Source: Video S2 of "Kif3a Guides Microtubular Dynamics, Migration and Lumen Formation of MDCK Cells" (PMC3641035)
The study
Kif3a is a subunit of heterotrimeric kinesin-2, a motor that moves toward microtubule plus ends and is best known for its role in cilia. The authors ask what it does outside cilia in MDCK cells, a cultured epithelial line, using wound-healing assays, live imaging of microtubules and three-dimensional culture in collagen.

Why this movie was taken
Available antibodies did not detect endogenous Kif3a, so a tagged version was filmed in live cells, also to rule out staining artefacts in fixed cells. MDCK cells stably expressing Kif3a-YFP and α-tubulin-CFP (microtubules) were grown to confluence for two days, scratched, and migrating cells were imaged six hours later by dual-camera TIRF microscopy, which shows only a thin layer near the glass. Left panel: Tubulin-CFP, grey. Middle: Kif3a-YFP, grey. Right: merge, Kif3a green and tubulin magenta, with clock. The clock runs from 0 to 2 min 50 s over 18 frames, so about 10 s apart (the caption says images were collected every 2 s for three minutes). Scale bar 5 µm.

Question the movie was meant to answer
Where is Kif3a-YFP relative to microtubules in migrating cells, and how do the two signals change over time?

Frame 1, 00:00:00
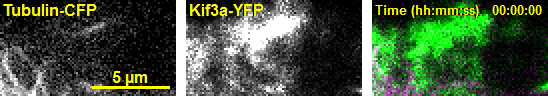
Kinesin-2 is a motor built from Kif3a, a partner subunit and, for Kif3b, the adaptor KAP3; in epithelial cells the partner is presumably Kif3b, since Kif3c is mainly neuronal (PMC7948976). It walks toward microtubule plus ends, which in migrating cells mostly face the periphery, and besides its work in cilia it is known from other studies to carry cargo such as APC. Here MDCK cells six hours into wound closure carry tagged Kif3a and α-tubulin, and TIRF restricts the view to the basal cortex, where microtubules end and adhesions form. The test is whether Kif3a gathers at particular microtubule segments, and whether it comes and goes as they grow or shrink.

At the start, Kif3a is already unevenly distributed: it is concentrated in an elongated patch about 5 µm long, over a weaker, grainy pool. A short microtubule segment lies within that patch, along its long axis, while the clearer, curved microtubules deeper in the field have no comparable accumulation. Kif3a therefore does not simply follow tubulin abundance. The dim region beyond still holds weak Kif3a and, at its far side, a small bright patch, so it is probably a thin cell margin, or membrane too far from the glass, rather than empty space. The large patch is saturated, so its inner structure is hidden, and one frame cannot tell motors arriving on the microtubule from a cortical pool that the microtubule has entered.

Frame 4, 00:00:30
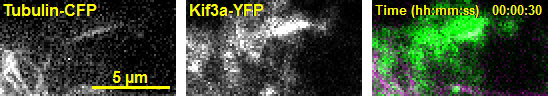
The broad Kif3a patch near the membrane shrinks, leaving a denser fraction along the microtubule. The wide accumulation persists through 10 s, thins from its cell-interior end by 20 s, and by 30 s is a narrow streak about 3 µm long on the distal part of the microtubule. The streak's front roughly matches the visible end of the microtubule, which reaches slightly farther outward after little advance earlier. Just beyond it lies a faint Kif3a spot, already present as haze at 10–20 s.

This is compatible with two pools: motors bound along the microtubule and a surrounding pool that can unbind, diffuse or move out of the TIRF layer within seconds. But Kif3a also dims by about a fifth in a cell region away from the patch, while tubulin does not dim, so bleaching probably takes part of the signal and saturation may have hidden the streak earlier. How much Kif3a really left cannot be read from the display. Directed walking is plausible but cannot be resolved at 10 s intervals, and one small extension does not show that Kif3a drives growth.

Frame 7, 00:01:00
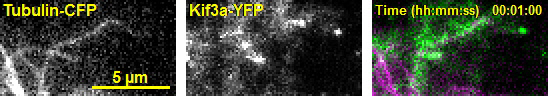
Kif3a becomes concentrated at discrete sites on microtubules, including the far end of the peripheral one. The streak on this microtubule breaks up by 40 s, while a Kif3a cluster brightens at its interior end although the signal elsewhere falls, and disperses by 50 s. At 50 s grainy Kif3a lines much of the shaft, and by 60 s a brighter cluster sits near its distal bend.

Beyond the bend, faint tubulin at 50–60 s continues as far as the outer Kif3a spot and not detectably past it, so the spot most likely marks this microtubule's tip, too dim in TIRF to see clearly. The spot had sharpened at 40 s and moved outward by about 1 µm in 30 s, roughly 2 µm/min. Purified Kif3a/b walks at about 15 µm/min or faster (PMC7948976, PMC12527917), so the spot more likely rides a slowly extending tip than a freely walking motor cluster.

A second short microtubule appears nearer the interior at 50 s and is clearer at 60 s, with Kif3a brightest toward its outer end. This supports enrichment near ends, but the microtubule may have grown there or simply entered the TIRF layer. The Kif3a signal has about halved since 20 s away from these sites too, so its overall fading is not evidence of motors leaving.

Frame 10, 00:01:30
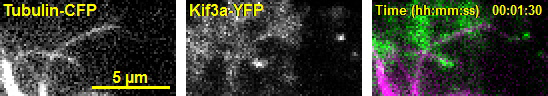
Kif3a now persists mainly near microtubule ends and thins along the shafts, although the shafts stay in place. The cluster at the peripheral microtubule's bend has gone by 70 s, when the brightest Kif3a on that shaft lies about 1 µm farther in, and by 80 s this too is a grainy pool. The tubulin remains, so Kif3a loss there does not require depolymerization; unbinding could explain it. Broad patches away from clear microtubules also brighten at 80 s, so the diffuse pool fluctuates.

On the shorter interior microtubule, Kif3a does not need visible tubulin to stay. At 70 s the visible end dims and drops back by about 0.5 µm, leaving the Kif3a cluster roughly 0.6 µm ahead of it, and by 80 s tubulin reaches the cluster again. The end may have shrunk and regrown, or left and re-entered the TIRF layer. By 90 s Kif3a is a compact spot up to about 0.5 µm behind an end that has gained only about 0.3 µm since 60 s.

The outermost Kif3a spot shifts by about 0.4 µm in 30 s, mostly sideways, and the peripheral shaft shifts sideways by a similar amount. Faint tubulin still runs from the bend to about the spot through 80 s. This fits Kif3a held at a slow or paused tip of a microtubule that is sweeping sideways.

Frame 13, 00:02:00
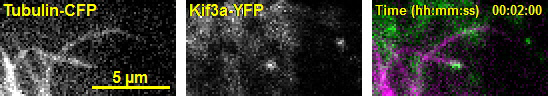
Kif3a now moves outward with a microtubule tip. The interior microtubule, whose end barely advanced up to 90 s, extends toward the periphery by about 0.7 µm in 30 s, and the compact Kif3a spot advances as far. Most of the spot's movement comes by 110 s and little after, and it stays within about half a micrometre of the visible end. This strengthens the case for a Kif3a pool retained near the tip. At under 2 µm/min it is far slower than typical kinesin-2 walking, so the cluster probably travels with the tip, its motors perhaps arriving and exchanging unseen. Outward sliding of the microtubule, or more of it entering the TIRF layer, could look similar.

The outermost Kif3a spot does not advance; it fluctuates and dims, and drifts about 0.3 µm sideways together with the peripheral shaft. The faint tubulin beyond the bend is weak in its last half micrometre, so contact with the spot is less certain here, but the shared drift still fits a paused tip better than a fixed cortical site. The broad Kif3a pool weakens, as bleaching would also produce, though the shafts remain.

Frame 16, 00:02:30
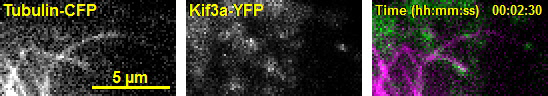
Kif3a spreads from a compact spot into a streak along the interior microtubule as its visible end repeatedly pulls back and returns. The end retreats by about 0.5 µm at 130 s, to roughly where Kif3a sits, extends by about 0.8 µm at 140 s on a more bent path, and is back by about 0.6 µm at 150 s. Kif3a's brightest point moves by only about 0.2 µm through this, while Kif3a lines the distal micrometre or so at 140–150 s. At 150 s the streak continues past the visible end. Kif3a may therefore mark a stretch where shrinkage stops and regrowth starts, but the end could simply leave and re-enter the TIRF layer. Either way, Kif3a can hold its place while the end moves.

A new Kif3a cluster also appears deeper in the cell at 140 s, within about 0.3 µm of a short, faint tubulin segment. The brightest Kif3a there is about 0.7 µm farther out at 150 s, so cluster movement and new recruitment cannot be separated.

The outermost spot again drifts sideways by about 0.3 µm, as does the peripheral shaft, and faint tubulin at 130–150 s can be followed to the spot but not beyond. A stalled tip is now the better reading than a separate cortical site.

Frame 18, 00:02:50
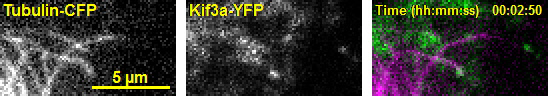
Kif3a gathers back near the interior microtubule's tip. The streak condenses into a compact cluster by 160 s and advances about 0.4 µm over the interval, mostly in the first 10 s. The tubulin end extends by about as much and becomes clearer, with Kif3a staying within about 0.3 µm. Retention near the tip therefore recovers after loosening, though motors arriving and outward movement of the existing cluster look alike here.

Deeper in the cell, Kif3a spreads into a grainy patch about 1.5 µm wide. A further microtubule becomes clear at its border at 170 s, but its tubulin was already faintly visible beside the patch at 150–160 s, so the order in which motor and microtubule arrived is unknown. The microtubule may have grown, or come closer to the glass. Kif3a also sharpens near the peripheral microtubule's bend, behind its visible end, while the outermost spot persists at the end of its faint extension.

Overall, Kif3a concentrates transiently near microtubule ends and in patches rather than coating microtubules evenly. Whether it promotes growth needs perturbation.

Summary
Kif3a, a subunit of the plus-end-directed motor kinesin-2, redistributes within seconds near the basal cortex of a migrating MDCK cell, while several microtubule shafts persist. At 0 s it fills a broad, saturated patch around a short peripheral microtubule. By 30 s this has thinned to a streak, and by 60 s Kif3a forms separate clusters on microtubules and at the far end of the peripheral one. The shaft cluster disperses by 80 s although its tubulin remains, so Kif3a loss there does not require depolymerization. Kif3a also dims across the whole field, by well over half, while tubulin does not, so bleaching probably explains part of the overall fading but not the changes in pattern.

On a shorter interior microtubule, Kif3a condenses near the outer end by 90 s and moves outward with it by about 0.7 µm by 120 s. The visible end drops back by about 0.5 µm at 70, 130 and 150 s and returns within 10 s each time. Kif3a stays close, spreads into a streak at 140–150 s, then gathers near the tip again by 160–170 s. Motors probably bind, walk and exchange within these clusters, but 10 s sampling cannot show individual steps.

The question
The movie answers this partly. Kif3a-YFP concentrates transiently near microtubule ends and in patches, without coating microtubules evenly. Two microtubules support this. On the interior one, Kif3a is compact near the end at 90 s, follows it outward by 120 s, and is there again at 170 s, though the association is loose at 70 and 130–150 s. On the peripheral one, an outer spot advances by about 1 µm from 30 to 60 s, and faint tubulin reaches about to it and not beyond.

Plus ends are inferred, because no tip marker is present. TIRF cannot separate growth from entry into the imaged layer. The merge shows the preceding frame of both channels throughout, so its overlap is valid but 10 s behind the single panels. One small region cannot show that Kif3a controls microtubule dynamics.

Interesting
1. Kif3a holds its place near the interior microtubule's end as that visible end drops back and returns, three times. It could mark a site where shrinkage stops and regrowth begins. Confidence is low: one microtubule, and the end may only leave the TIRF layer. Test: faster imaging with EB1, comparing rescue frequency after Kif3a depletion and re-expression.

2. An outermost Kif3a spot persists from about 40 to 170 s. After its early outward advance it drifts sideways by about 1.2 µm, together with the peripheral shaft, while a second spot farther out moves much less. Kif3a therefore probably stays on a stalled tip of a microtubule that is sweeping sideways, rather than at a fixed adhesion. Confidence is moderate, because the tubulin there is near the detection limit. Test: co-image EB1, APC and paxillin, then depolymerize microtubules with nocodazole.

3. Kif3a forms a patch deeper in the cell beside a faint microtubule that becomes clear at 170 s. Tubulin is already faintly there when the cluster appears at 140 s, so either could have come first: cortical Kif3a capturing a microtubule, or motors delivered by it. Confidence is low. Test: combine TIRF with volumetric imaging and compare arrivals at patches with random sites.

